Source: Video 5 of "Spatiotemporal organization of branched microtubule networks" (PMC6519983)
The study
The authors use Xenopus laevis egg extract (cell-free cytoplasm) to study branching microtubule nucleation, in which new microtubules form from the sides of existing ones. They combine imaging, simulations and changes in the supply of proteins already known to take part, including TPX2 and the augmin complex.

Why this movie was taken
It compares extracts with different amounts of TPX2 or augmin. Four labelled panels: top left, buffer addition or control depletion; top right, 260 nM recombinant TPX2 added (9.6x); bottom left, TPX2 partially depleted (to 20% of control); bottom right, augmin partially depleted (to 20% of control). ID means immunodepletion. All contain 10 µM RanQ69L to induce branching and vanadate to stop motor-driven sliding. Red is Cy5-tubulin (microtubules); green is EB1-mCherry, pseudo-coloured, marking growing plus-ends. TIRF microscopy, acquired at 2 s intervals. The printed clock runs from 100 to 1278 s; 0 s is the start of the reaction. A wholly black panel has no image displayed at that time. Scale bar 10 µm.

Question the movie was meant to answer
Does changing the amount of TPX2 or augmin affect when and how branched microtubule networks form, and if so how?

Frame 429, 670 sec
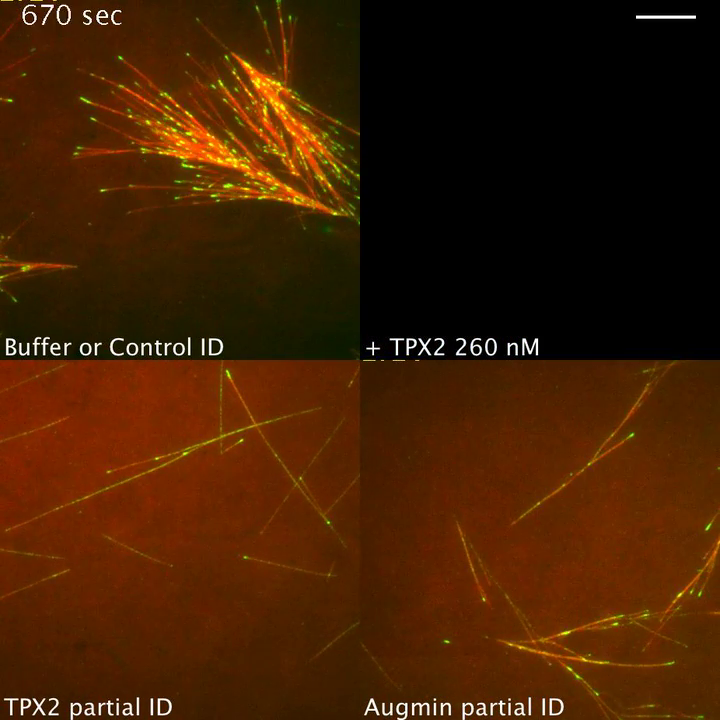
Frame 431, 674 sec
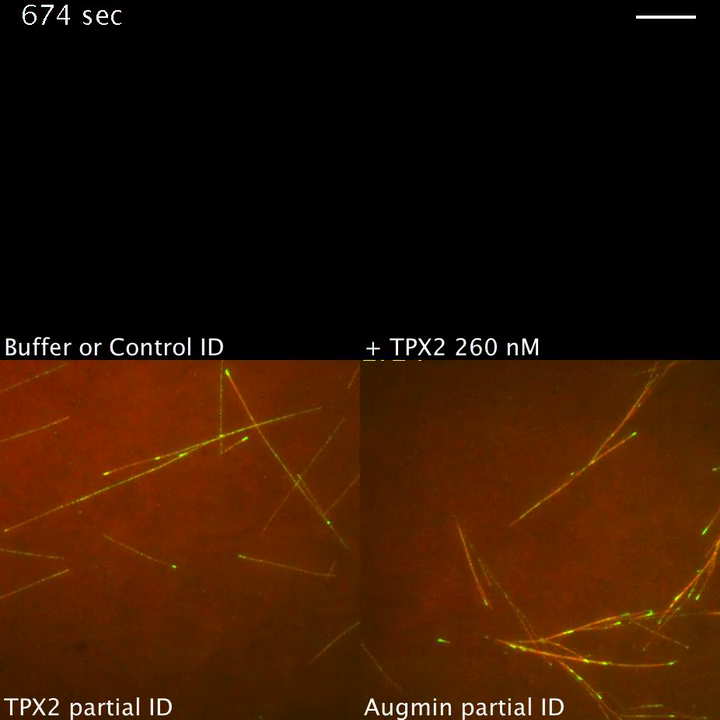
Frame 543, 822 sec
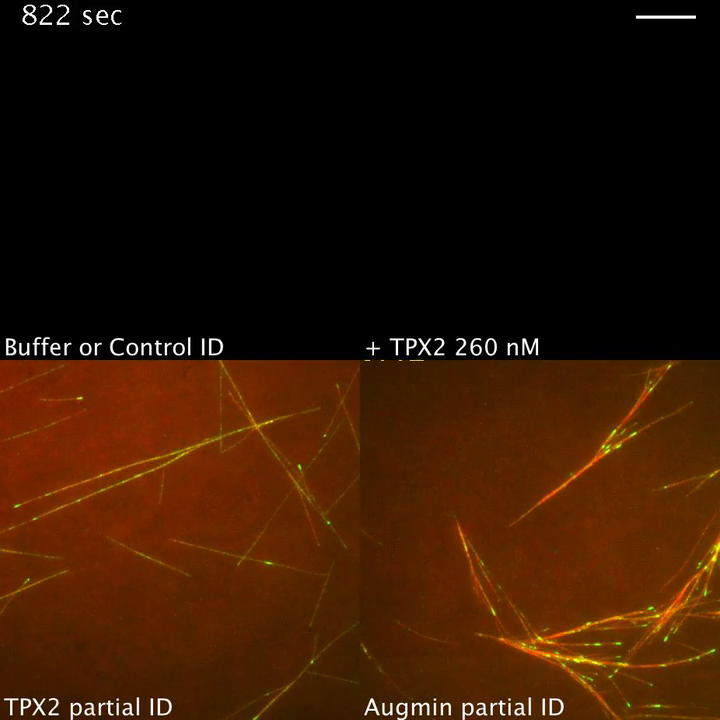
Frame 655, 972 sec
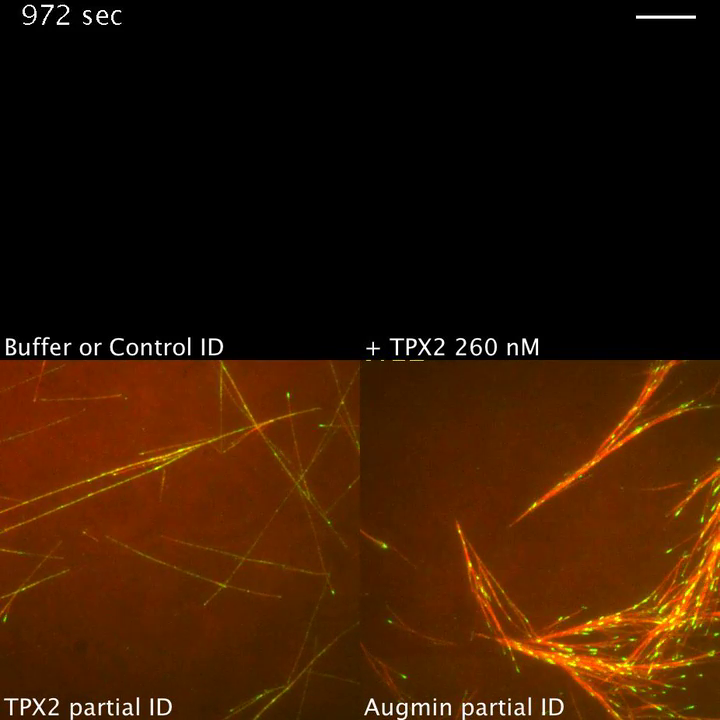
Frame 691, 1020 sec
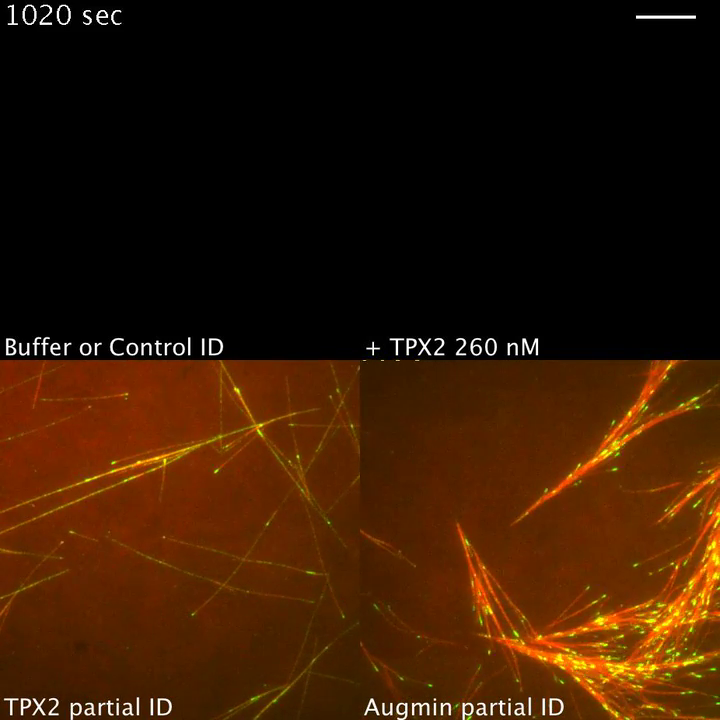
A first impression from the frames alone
A new microtubule starts at another filament's rear end and leaves at a wide angle, making a lasting V. Seen: at 638 s the upright filament ends bare at its base. By 670 s a short EB1-tipped microtubule rises from that base, and it is slightly longer at 674 s. The two stay joined as a V through about 1020 s. EB1 was at the upright filament's opposite end at 442 s, so the base is probably its minus-end. The opening is far wider than the shallow daughter angles elsewhere. Known: augmin/TPX2 daughters usually leave at shallow angles. Inference: this could be nucleation at a minus-end-associated γ-tubulin site, a rare wide-angle branch, or a chance founder landing at the base. The notes do not describe it.

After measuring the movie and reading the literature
New microtubule starts at another's rear end
In frog-egg extract with little TPX2, one microtubule was seen to start at the fixed rear end of another and grow away at about 65 degrees, from a spot that had already glowed with a growing-end protein before the first microtubule could be seen; why it started there is untested.

Untested first: no nucleator is labelled in this movie, starts and ends were not counted, and no comparison across TPX2 dose was made. What follows is one event at one site.

The event is real. In the TPX2-depleted panel an upright filament crosses a long branching line, its plus-end up and its lower end fixed. A comet leaves that lower end to the upper right at about 646-649 s, grows at 9.9 µm/min and extrapolates back to the base at about 645 s. The fitted lines meet within about 0.1 µm of the base and open at 65 degrees. The V lasts to 1020 s. The reader's refuting test on position, a first signal away from the base or drifting in, fails.

The spot has a history. A bright EB1 dot sits on the same pixel at 361-366 s, before any filament is visible, then fades, nearly vanishing at 399-407 s. The upright then appears in one step of several micrometres, too quick for growth, as if it had grown off the glass from that point and lain down. The dot may therefore be only the upright's own birth. The base flashes again at 633-636 s, about 10 s before the new arm starts. At frames 583-591 EB1 moves up from the base, and a faint third arm follows at 144 degrees; an antiparallel comet arriving soon after makes that start uncertain. A flash at frame 615 has no identified arm, so flashes do not prove starts. The one other static dot I checked had no filament.

An ordinary branch from the oldest lattice is slightly favoured. First branches concentrate near minus-ends in this paper, also at low TPX2, and Video 8 shows a narrower V near a rear end. The angle is unusual against the paper's 9 degree spread, but direction helped to choose the mother there, purified proteins give branches at wide angles, and settling on glass widens angles in another system. A fixed focus holding several nucleation sites remains nearly as likely. Chance overlap is improbable, but only on assumed counts.

The V was not mentioned or marked in the passages and figures I opened, including both figures showing this experiment. Nucleation near minus-ends is known; what is left is one well-timed wide-angle example with an earlier dot. Deciding it needs labelled gamma-tubulin and augmin, passivated glass, and a count of wide starts at ends across TPX2 doses.

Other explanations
1. A fixed focus at or on the glass holding the first minus-end and carrying more than one nucleation site, e.g. several gamma-TuRCs or an aggregate (about 38%). For: EB1 dot on the same pixel before the lattice was visible; one clear and one uncertain later start there; unrelated directions. Against: the 361 s dot may just be the upright's own birth (7.6 µm at landing, 421 s, fits growth since about 361-375 s); the dot nearly vanishes at 399-407 s; the third start is crowded by an antiparallel comet reaching the base at frames 593-599; the one other static dot checked, (190, 405), has no filament by frame 265; a flash at frame 615 has no identified arm.
2. Chance founder at the base (about 10%). Expected 0.01-0.06 such coincidences, on ASSUMED numbers (20-40 starts, 10-25 ends) and uniform placement; the real counts were not made.
3. Filament growing down from solution and touching at the base (about 5%). Lattice then remains anchored at the base, which argues against it.
4. Display or compression artefact (about 2%). Smooth motion in both channels.

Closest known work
Nearest: PMC6519983 (source, opened): same extract, branches preferentially near minus-ends, including low TPX2. Different here: a 65 deg angle, start at the end itself, and an earlier EB1 dot at that pixel.
PMC6959992 (opened by keyword): Xenopus proteins on stabilised templates; branches from augmin/TPX2 puncta, angles below 90 deg with 0-15 deg commonest, TPX2 alone slightly wider. Different: purified system; no repeated starts at one minus-end in the passages read.
PMC6959987 (opened by keyword): Drosophila augmin and gamma-TuRC; widely varying junction angles, attributed to settling on the coverslip; junctions along the whole length including tips. Different: pre-formed microtubules joined in vitro.
PMC10881172, PMC11099078, PMC7338055, PMC9930161: search results only, not opened.
Left as new: a single well-timed wide-angle example, with its earlier dot.

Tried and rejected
Comet drifting in from solution: rejected. Branch from the long oblique line: rejected, start about 16 px (2.7 µm) below it. Repeated frames: none. A bright dot always precedes a microtubule: not supported, 1 of 1 other dot checked had no filament by frame 265. An EB1 flash at the base always means a start: not supported (frame 615). The 144 deg arm as the antiparallel comet running past the base: not excluded, although the flash at 583-587 precedes that comet's arrival at 593-599. Augmin-panel V at frames 313-401: starts down the mother at a shallow angle, an ordinary branch. Not run: count of all starts and ends, nucleator labelling (no such channel), systematic search of the control and TPX2-addition panels, test of TPX2 dose.

